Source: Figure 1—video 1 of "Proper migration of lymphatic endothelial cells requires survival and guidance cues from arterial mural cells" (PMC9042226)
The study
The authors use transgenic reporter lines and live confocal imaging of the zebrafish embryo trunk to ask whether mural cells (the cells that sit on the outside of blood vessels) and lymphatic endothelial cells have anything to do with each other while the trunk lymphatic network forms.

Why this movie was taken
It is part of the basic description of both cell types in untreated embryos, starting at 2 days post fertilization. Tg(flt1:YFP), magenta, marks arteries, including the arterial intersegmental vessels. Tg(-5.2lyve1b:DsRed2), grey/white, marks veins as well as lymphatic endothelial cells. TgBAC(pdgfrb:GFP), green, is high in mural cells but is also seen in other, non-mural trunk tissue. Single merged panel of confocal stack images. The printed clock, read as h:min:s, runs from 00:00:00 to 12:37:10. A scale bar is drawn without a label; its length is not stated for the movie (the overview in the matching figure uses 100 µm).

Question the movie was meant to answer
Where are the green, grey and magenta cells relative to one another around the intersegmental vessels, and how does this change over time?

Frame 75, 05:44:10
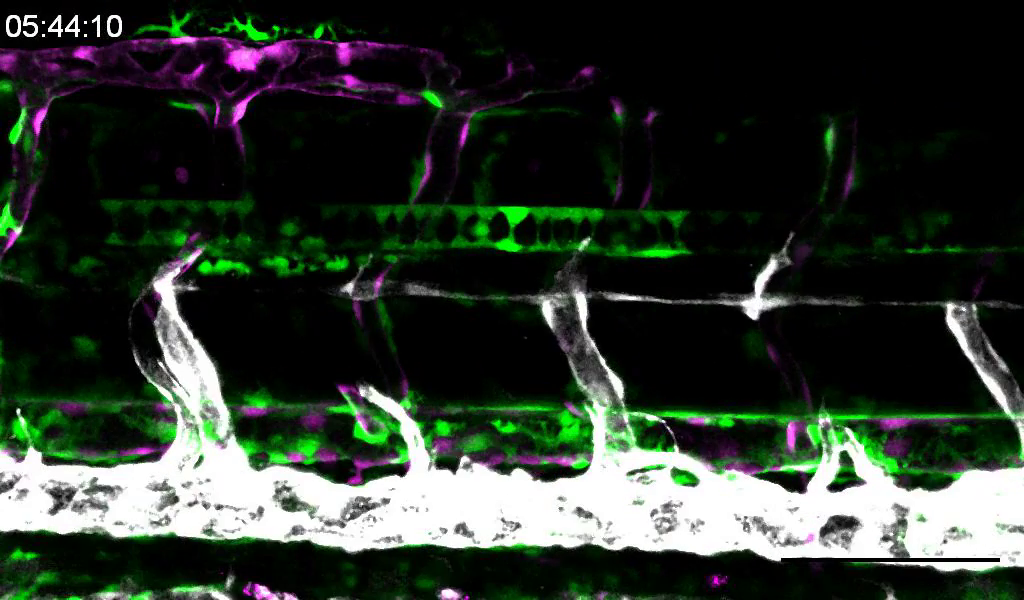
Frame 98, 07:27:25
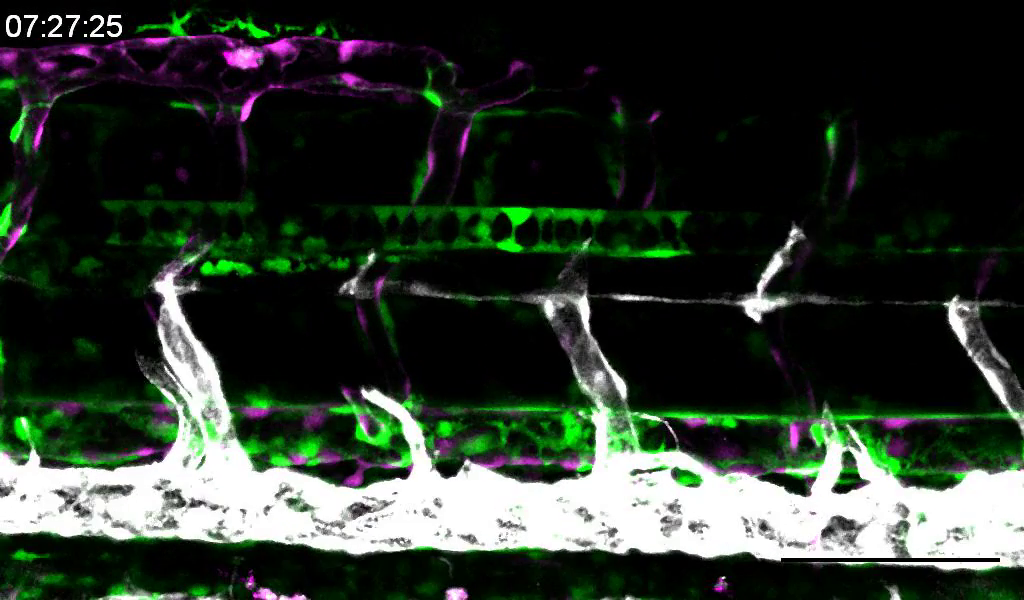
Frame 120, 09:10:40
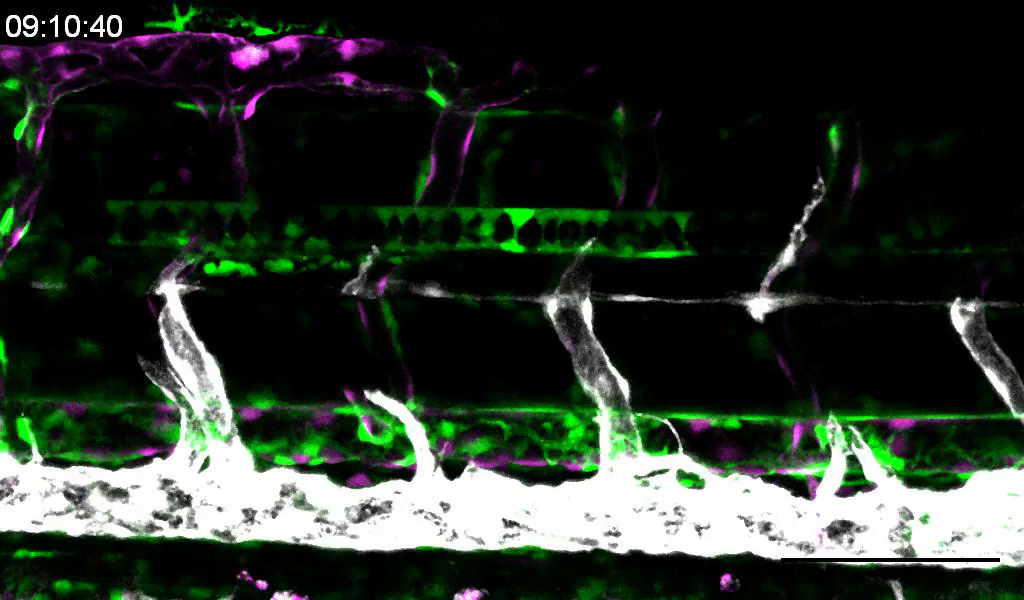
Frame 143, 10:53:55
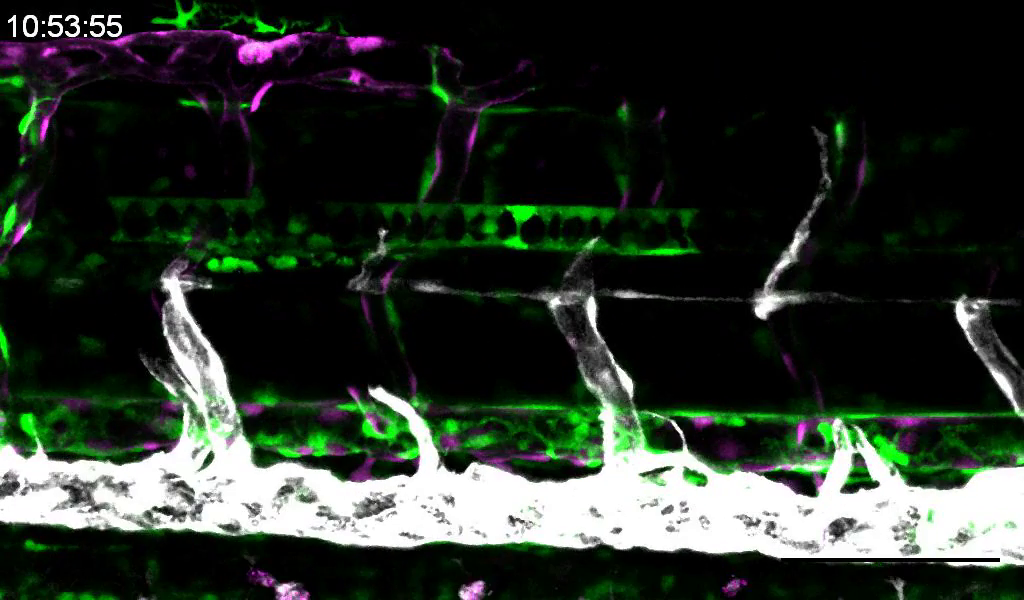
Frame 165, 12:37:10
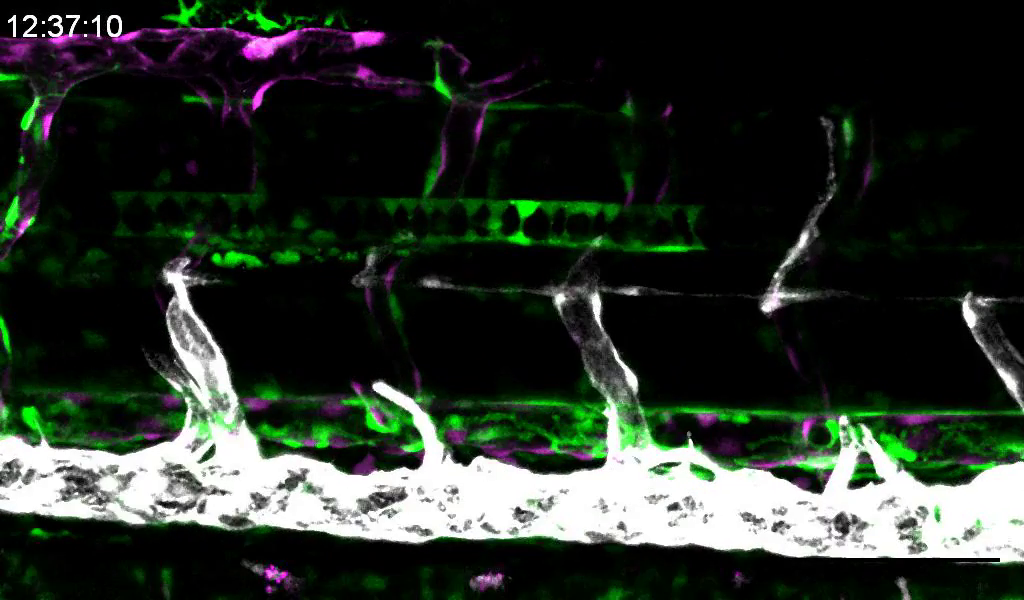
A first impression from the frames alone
Lymphatic process crosses the gap to a pre-placed mural cell in abrupt steps. Frames: the DsRed2-positive process is blunt at 07:27, pointed at 08:01, and by 08:36 is a long beaded process ending beside the faint lower extension of a GFP cell that was already on the artery. It thickens at 09:10 and steps up again by 10:19. The myoseptal base stays attached. Inference: the largest step ends where the mural cell begins, so a local mural or arterial cue could trigger rapid extension. Known from other work: Cxcl12 and arteries guide these cells, so the mural cell need not be the source. The order (mural cell first, lymphatic process second) is clear here, but only in one case.

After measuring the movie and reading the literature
Lymphatic sprout climbs artery toward waiting mural cell
In one zebrafish artery, a lymphatic sprout paused and then climbed past a mural cell that was already there, an event the source paper itself shows; whether reaching that cell sets the timing of the climb was not tested.

The test this idea needs, many arteries imaged every few minutes with mural cells removed just before the sprout arrives, cannot be run on this movie. What follows rests on one artery.

The sprout and its mural cell are real. The movie contains 23 time points, 34.4 min apart. A pdgfrb-positive cell with a thin downward process is on the artery from the first frame. A DsRed2-positive stub pauses from 2.3 to 5.2 h and then climbs while its base stays attached. The largest tip step is about 16 um between 8.0 and 8.6 h.

Two parts of the first description do not hold. First, abruptness depends on what is tracked. The faint beaded tip jumps 36-37 px at two thresholds, but at the strictest threshold the brighter continuous part advances 10, 19 and 18 px in successive intervals. Second, the largest step does not end where the mural cell begins: it starts level with the lower end of the mural process and ends alongside it, about 17 um below the soma. An earlier spurt, at all thresholds, occurred 14-23 um below that process.

Imaging depth is an unlikely explanation: Fig 1B appears to show this sprout mid-climb with both artery walls in view and no signal beyond the tip.

The other movies confirm the order but not the trigger. Mural cells preceded the climb in 3 of 3 contact movies viewed. In the single movie labelled no interaction, height stayed flat for about 8 h and then rose quickly. That hints that contact is not required for a burst, but the grey panel clips faint tips, some time points are missing, the sprout also grew sideways, and GFP lies nearby. The contact example climbed more smoothly, so fitfulness is not general.

The source paper already states that mural cells come first, that sprouts extend and retract protrusions toward them, that 18 of 21 follow them, and that sprouts in contact travel twice as fast. It reports reduced migration after mural ablation; I viewed the ablated example, which hardly advances. This supports a general role for mural cells, not a trigger for this step. Only step timing against distance to the mural process is unplotted. Among the papers opened, the nearest outside it describes a probing-to-directed switch in brain tip cells under Cxcl12b-Cxcr4a.

Conclusion: order and climb are confirmed and already published; abruptness is only partly confirmed; the trigger is untested.

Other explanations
1. Reaching the mural process triggers acceleration (about 10%). For: largest faint-tip step starts there; contacting sprouts finish in about half the time (Fig 1G, n=5 v 3); ablation shortens migration (Fig 2H). Against: one artery, threshold-dependent step, earlier spurt away from the cell. Fig 1G compares whole trips, not speed before and after contact. Needed tests, not possible here: 2-5 min imaging over many arteries, and single-cell ablation just before arrival with step timing scored.
2. Switch of the sprout from probing to directed movement under Cxcl12 or similar (about 25%; a possible mechanism within the best explanation). For: described in zebrafish brain tip cells (PMC12702683). Against: untested here.
3. Process present earlier outside the stack (about 5%). For: stack drift; red/green mean in the vessel box falls from about 28/35 to 5/9 and partly recovers. Against: Fig 1B appears to show this sprout mid-climb with both artery walls visible and no DsRed beyond the tip.
4. Sampling and detection (substantial, not separable): 34 min spacing and a faint tip crossing threshold can turn steady growth into a jump. The 10/19/18 px advance of the bright body favours this as a partial explanation.

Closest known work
Nearest: PMC9042226 (source, opened): same event, order, reaching and retracting protrusions, faster with contact, ablation. Left as new: only the timing of single tip steps against the position of the mural process, seen in 1 artery and untested.
PMC12702683 (opened): zebrafish brain tip cells extend and retract without direction, then move fast to target, needing Cxcr4a/Cxcl12b; similar pause then fast phase, but blood endothelium and no mural cell.
PMC8537713 (opened, passages only): pdgfrb marks mural cells on trunk intersegmental vessels; nothing on this event in those passages.
PMC7264274 (search abstract only): fibroblast and neuronal sources of Vegfc-processing factors. Bussmann 2010 and Cha 2012 known only through the source Introduction.

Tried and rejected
Splicing: repeats regular, 23 real time points. Hidden-in-stack: judged unlikely from Fig 1B. My earlier statement that the steps far exceed threshold jitter was wrong and is withdrawn: a check shows the main step is 36-37 px at two thresholds and 10 px at the third. First tracker on videos 4-6 lost the fading sprout; re-done for 5 and 6, with the first two points of video 5 still wrong and ignored. The video 6 burst is no longer called equal to the main one, because of clipping and missing time points. Re-tracking video 6 in its merged panel, tracking the ablation movie and opening video 3 and Fig 2-1 were not done. Automatic lower end of the mural process fluctuates after 5 h as it dims; the stable early value and brightened views were used.

